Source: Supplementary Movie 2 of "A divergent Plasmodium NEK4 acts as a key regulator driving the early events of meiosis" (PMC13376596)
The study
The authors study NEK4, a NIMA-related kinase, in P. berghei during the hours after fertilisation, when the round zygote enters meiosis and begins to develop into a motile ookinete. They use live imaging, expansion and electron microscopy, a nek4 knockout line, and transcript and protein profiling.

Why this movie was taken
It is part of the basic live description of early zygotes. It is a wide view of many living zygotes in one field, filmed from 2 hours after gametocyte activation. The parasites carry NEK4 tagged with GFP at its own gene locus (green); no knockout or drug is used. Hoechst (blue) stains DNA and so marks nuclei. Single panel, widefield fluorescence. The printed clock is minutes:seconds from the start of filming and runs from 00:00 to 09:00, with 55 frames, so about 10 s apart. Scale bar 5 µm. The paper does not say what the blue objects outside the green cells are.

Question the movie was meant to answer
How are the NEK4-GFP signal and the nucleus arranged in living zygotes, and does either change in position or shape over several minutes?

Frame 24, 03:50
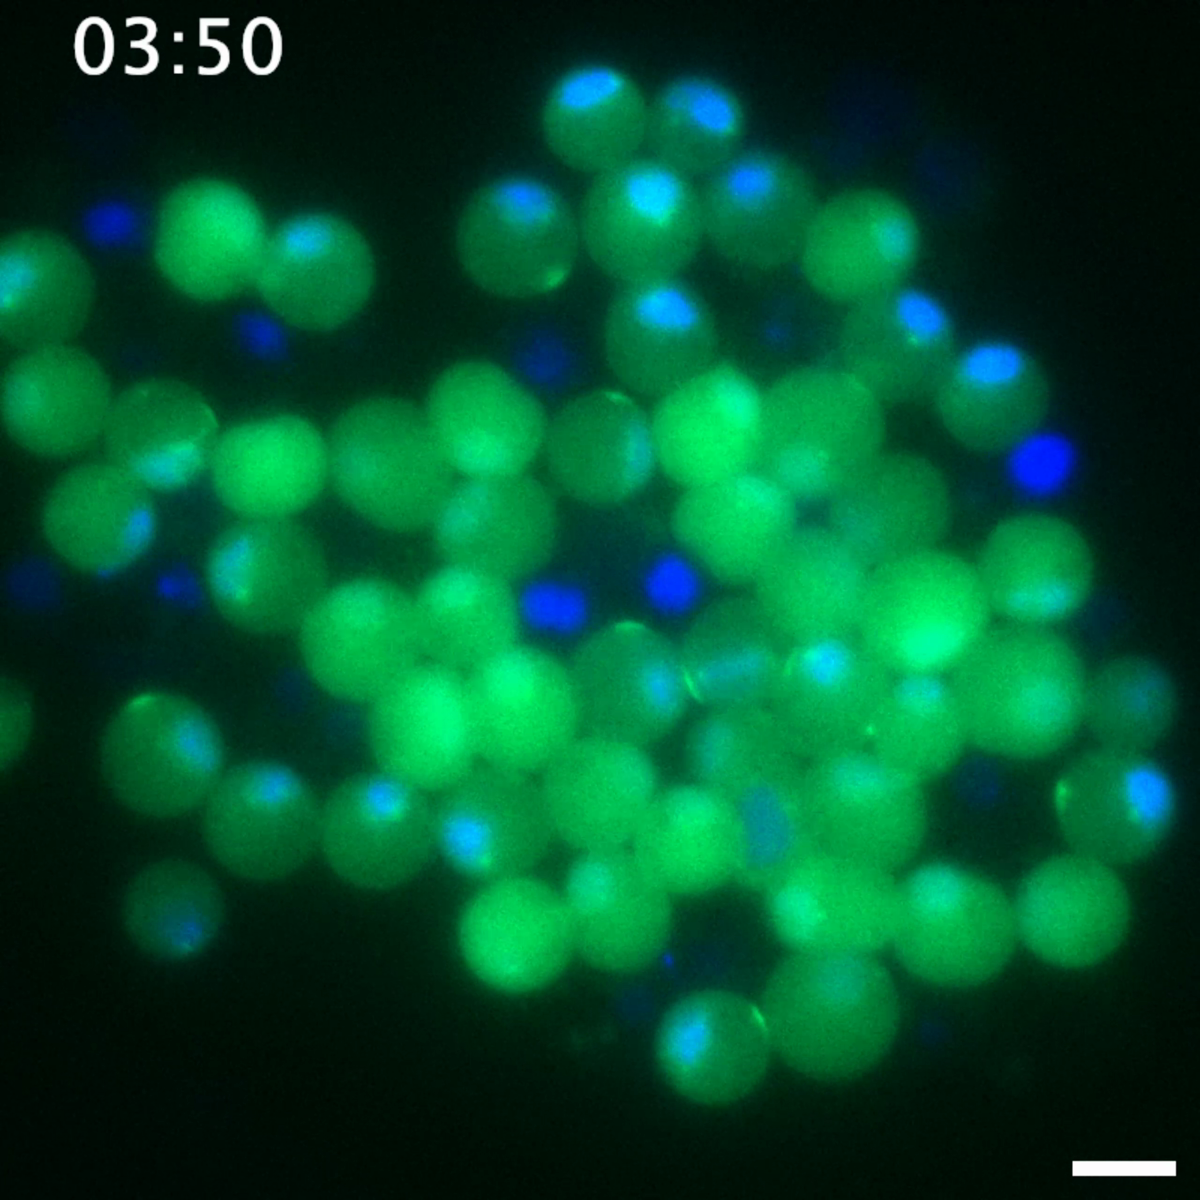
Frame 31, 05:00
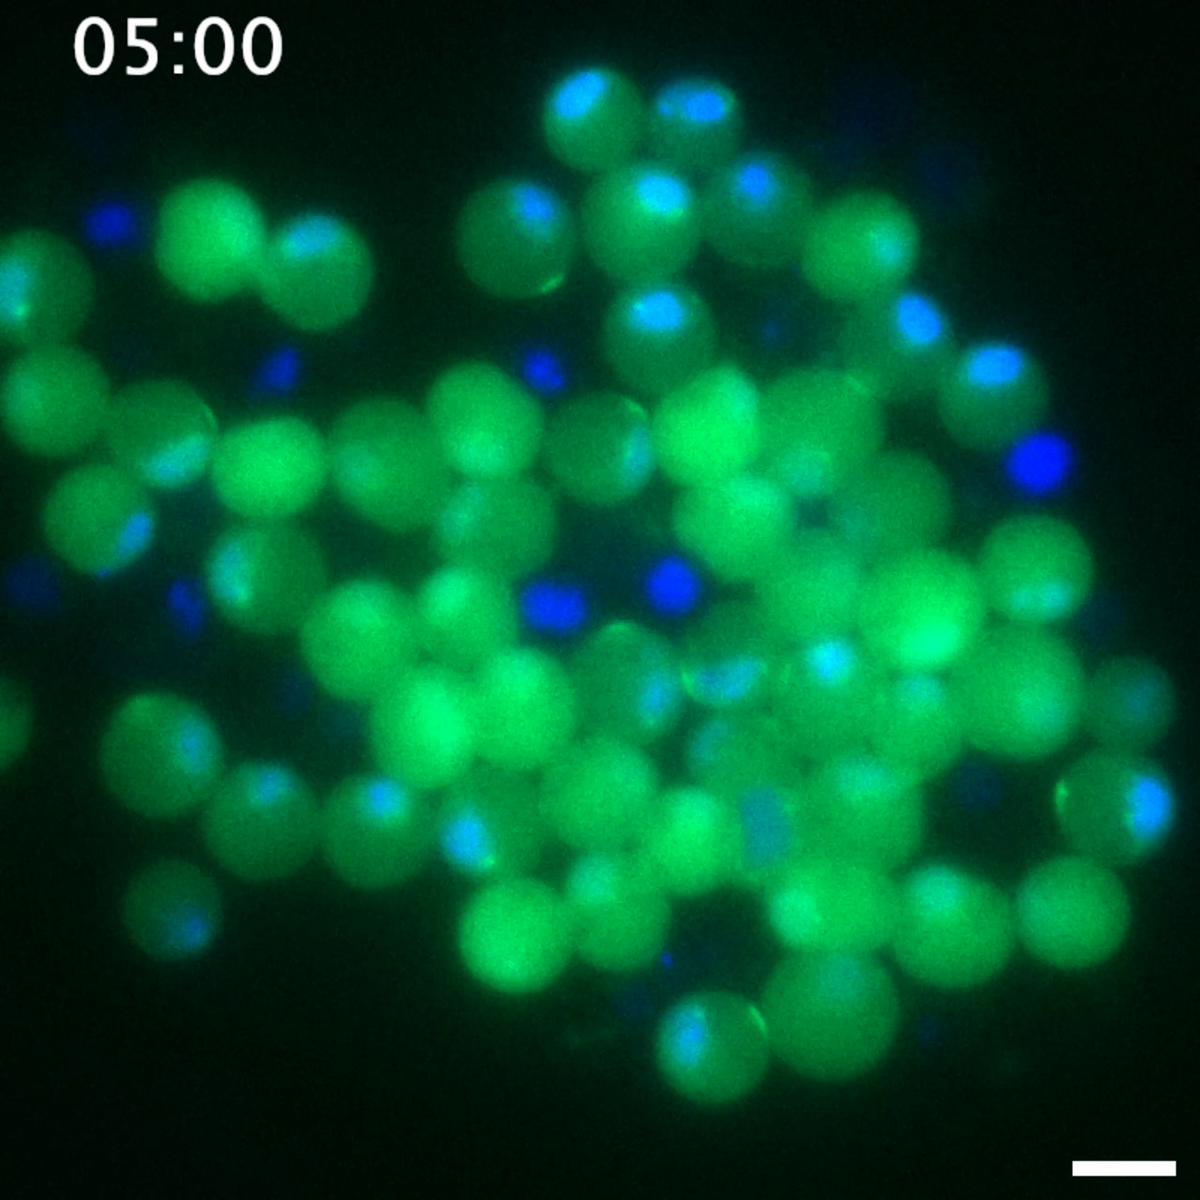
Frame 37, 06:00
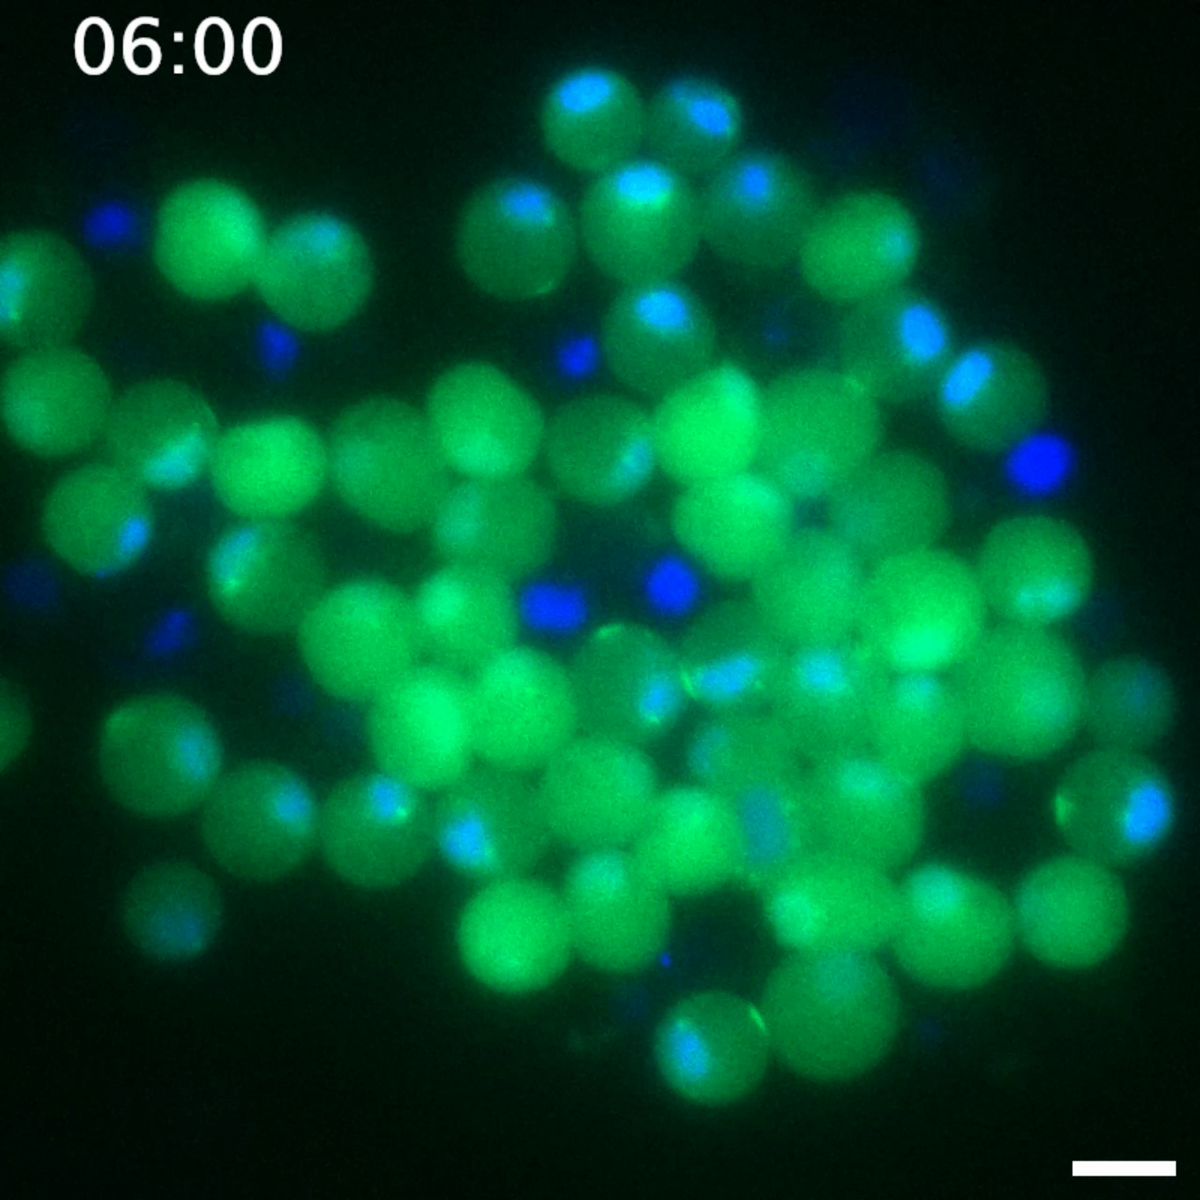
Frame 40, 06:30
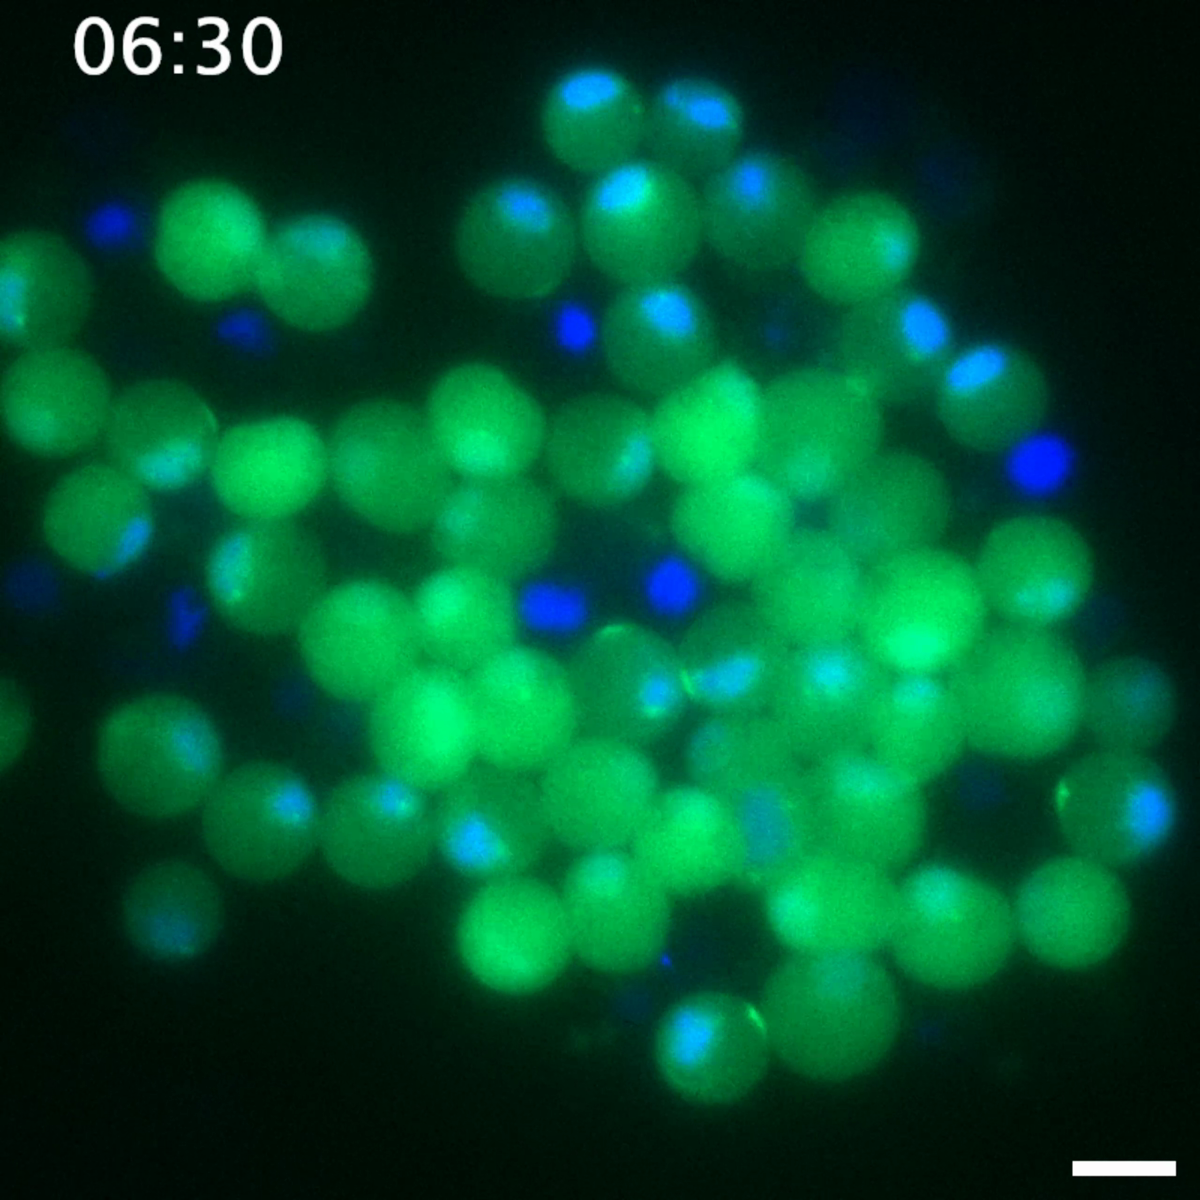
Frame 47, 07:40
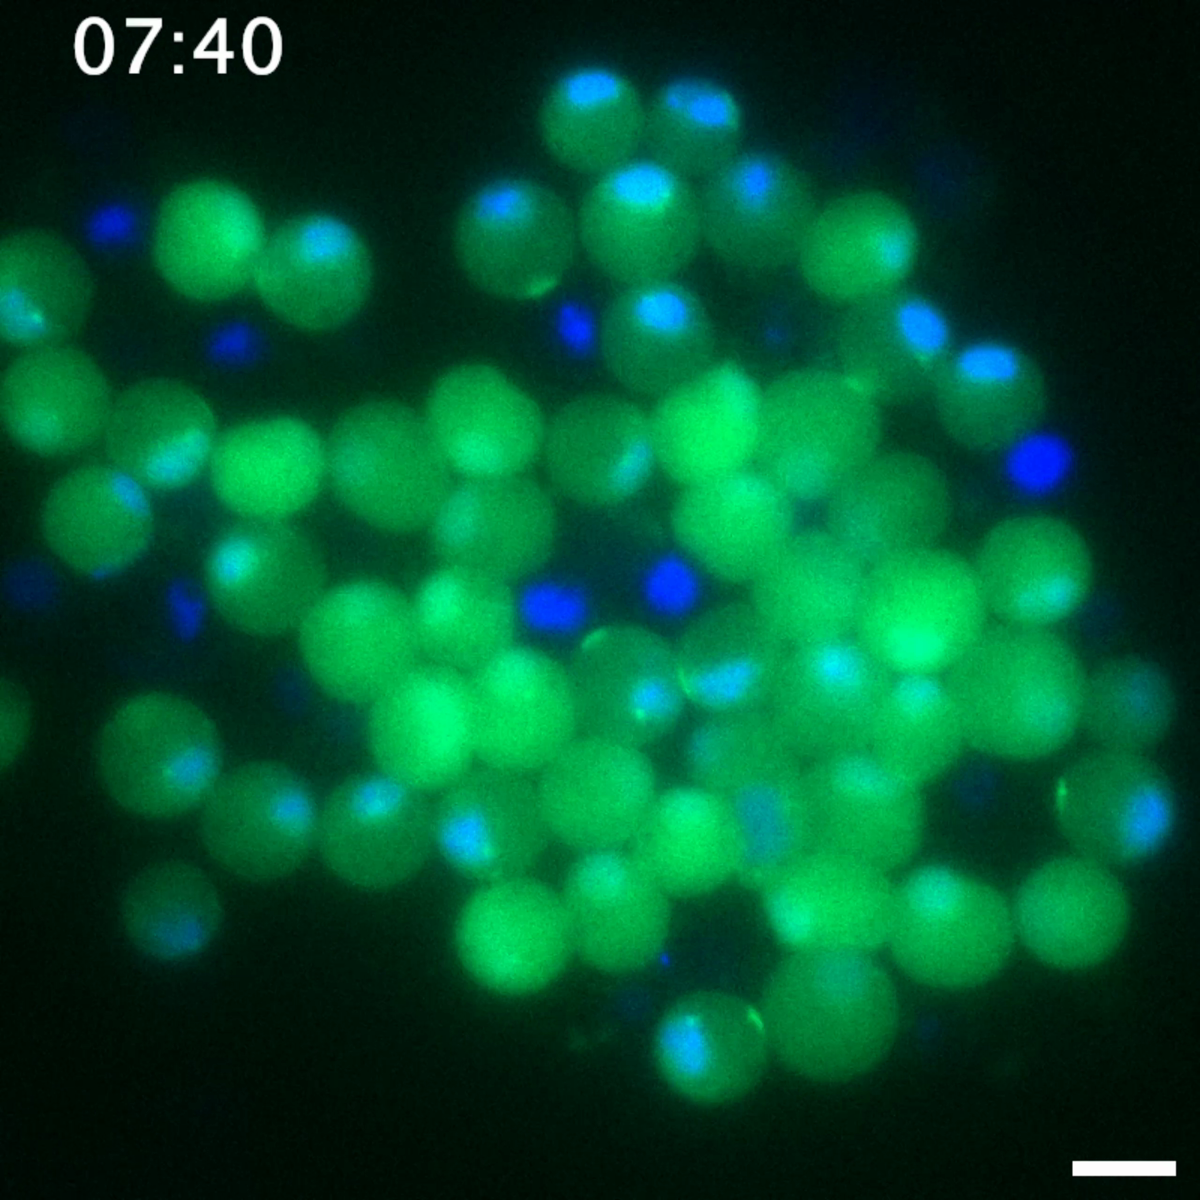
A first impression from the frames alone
A second NEK4 site sits on the cytoplasm-facing side or tip of the moving nucleus, separate from the rim patch. Seen: short foci or streaks of NEK4 touch the inner face or one tip of several nuclei and move with them. In some cells a rim patch is visible at the same time, so these are two sites. Inference: the nuclear site could be a microtubule-organising centre through which the nucleus is pulled, and the rim site a cortical or future apical structure. If so, NEK4 lies at both ends of a possible nucleus-cortex link.

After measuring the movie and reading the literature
NEK4 spot travels with nucleus; second stays put
In fertilised malaria parasites one small NEK4 spot sits on the moving nucleus while a separate patch stays nearly still at the cell edge, which is what the source paper itself reports and shows.

Soon after fertilisation the round malaria zygote enters meiosis and begins to choose the pole from which the motile ookinete will grow. The first reader noticed a NEK4 spot on the moving nucleus, separate from a patch at the cell rim, and guessed that one is a microtubule-organising centre and the other a future apical structure, joined so that the nucleus can be pulled.

The test that the pulling idea needs came out against it: across 12 zygotes the spot led 61 nuclear moves and trailed 73. I do not read this as refutation. The EB1 field, in which the paper says the spot leads, also scored near zero (96 v 81), although the showcased EB1 cell led clearly (15 v 3). A flattened view every 10 s may be too coarse.

The spots themselves are real. In 12 of 12 chosen cells the brightest interior spot lay at the nucleus in at least 50 of 55 frames, against 24-50% expected by area. Hoechst bleed gives an amplitude of only 2 or less, against 14-29. Four of the 12 cells clearly show nuclear spot and rim patch together, and the rim patch mostly keeps its place while the nucleus shifts. Spot and nucleus move together above time-shifted chance in 11 of 12 cells, but a stricter decoy is beaten in only 7, because the whole nucleus is bright. The spot is at a tip in 10 of 12 and consistently faces the cell interior in only 4, so that wording should be narrowed. The cells were picked for visible spots and say nothing about how common the arrangement is.

The source paper reports the finding from this very movie: two foci, one moving with the nucleus, one largely stationary (Fig. 2a). Expansion microscopy identifies MTOC and apical polar complex, two-colour imaging shows EB1 at both, and 45% and 62% of zygotes at 2 h carry the nuclear and surface focus (read from the plot). Some perinuclear microtubules appeared to reach the apical complex. The EB1 movies repeat the layout. No independent NEK4-GFP movie with green was opened.

Seen: two NEK4 sites, one on the nucleus. Supported by the paper: their identity. Untested: that force passes through them; the paper offers EB1-tipped stretched nuclei, perinuclear dynein and less movement without NEK4. Nothing new remains beyond an inconclusive count of leading and trailing.

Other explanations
1) Hoechst bleed-through or bright nuclear edge: about 2% for the focus; blue-only object amplitude 1.3-2.0, spots one-sided. The nucleoplasmic pool does inflate automatic scores and explains part of the broad signal in H. 2) Rim patch projected over the nucleus: about 3%; both sites visible and apart in 4 of 12 cells. 3) The mobile cytoplasmic NEK4 dot of Supp. Movie 1 passing the nucleus: under 5% as a general account, possible in some frames of B and K. 4) Whole-cell rotation moves both: contradicted in A, D, F by a nearly fixed rim patch; E turns late (rim SD 9.9 px), so some of its motion may be rotation. 5) Focus dragged by the nucleus rather than leading: not excluded.

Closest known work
Nearest: PMC13376596 (source, opened): same movie, same two sites, same identity, same MTOC-to-APC link; the two-colour EB1 and U-ExM checks proposed by the first reader are there. Left as new: nothing beyond an inconclusive lead/trail count. PMC12776498 (its preprint, opened in passages): same statements. PMC9934748 (ARK2-EB1 preprint, opened in passages): ARK2-GFP at one or two nuclear foci in 2 h zygotes; in the passages read no rim site and no swinging nucleus. PMC9719560 (apical polar ring, abstract only, not opened) and PMC3495404 (Pfnek-4, abstract opening only, not opened): no such pair of sites seen there.

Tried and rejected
Bleed-through (rejected; the blue-only position used in a check was misplaced and is discarded). Whole-field counts of bright v dark extrema did not discriminate (50-58 v 49-61). Masked co-movement alone as evidence: weakened by decoys (7 of 12). Movies 8 and 10 as controls: no green. First lead test over 12 NEK4 cells: 183 v 161 later moves, only L at p=0.02 and no correction for 12 cells; cell E trailed in both its movies. Swing test: null.

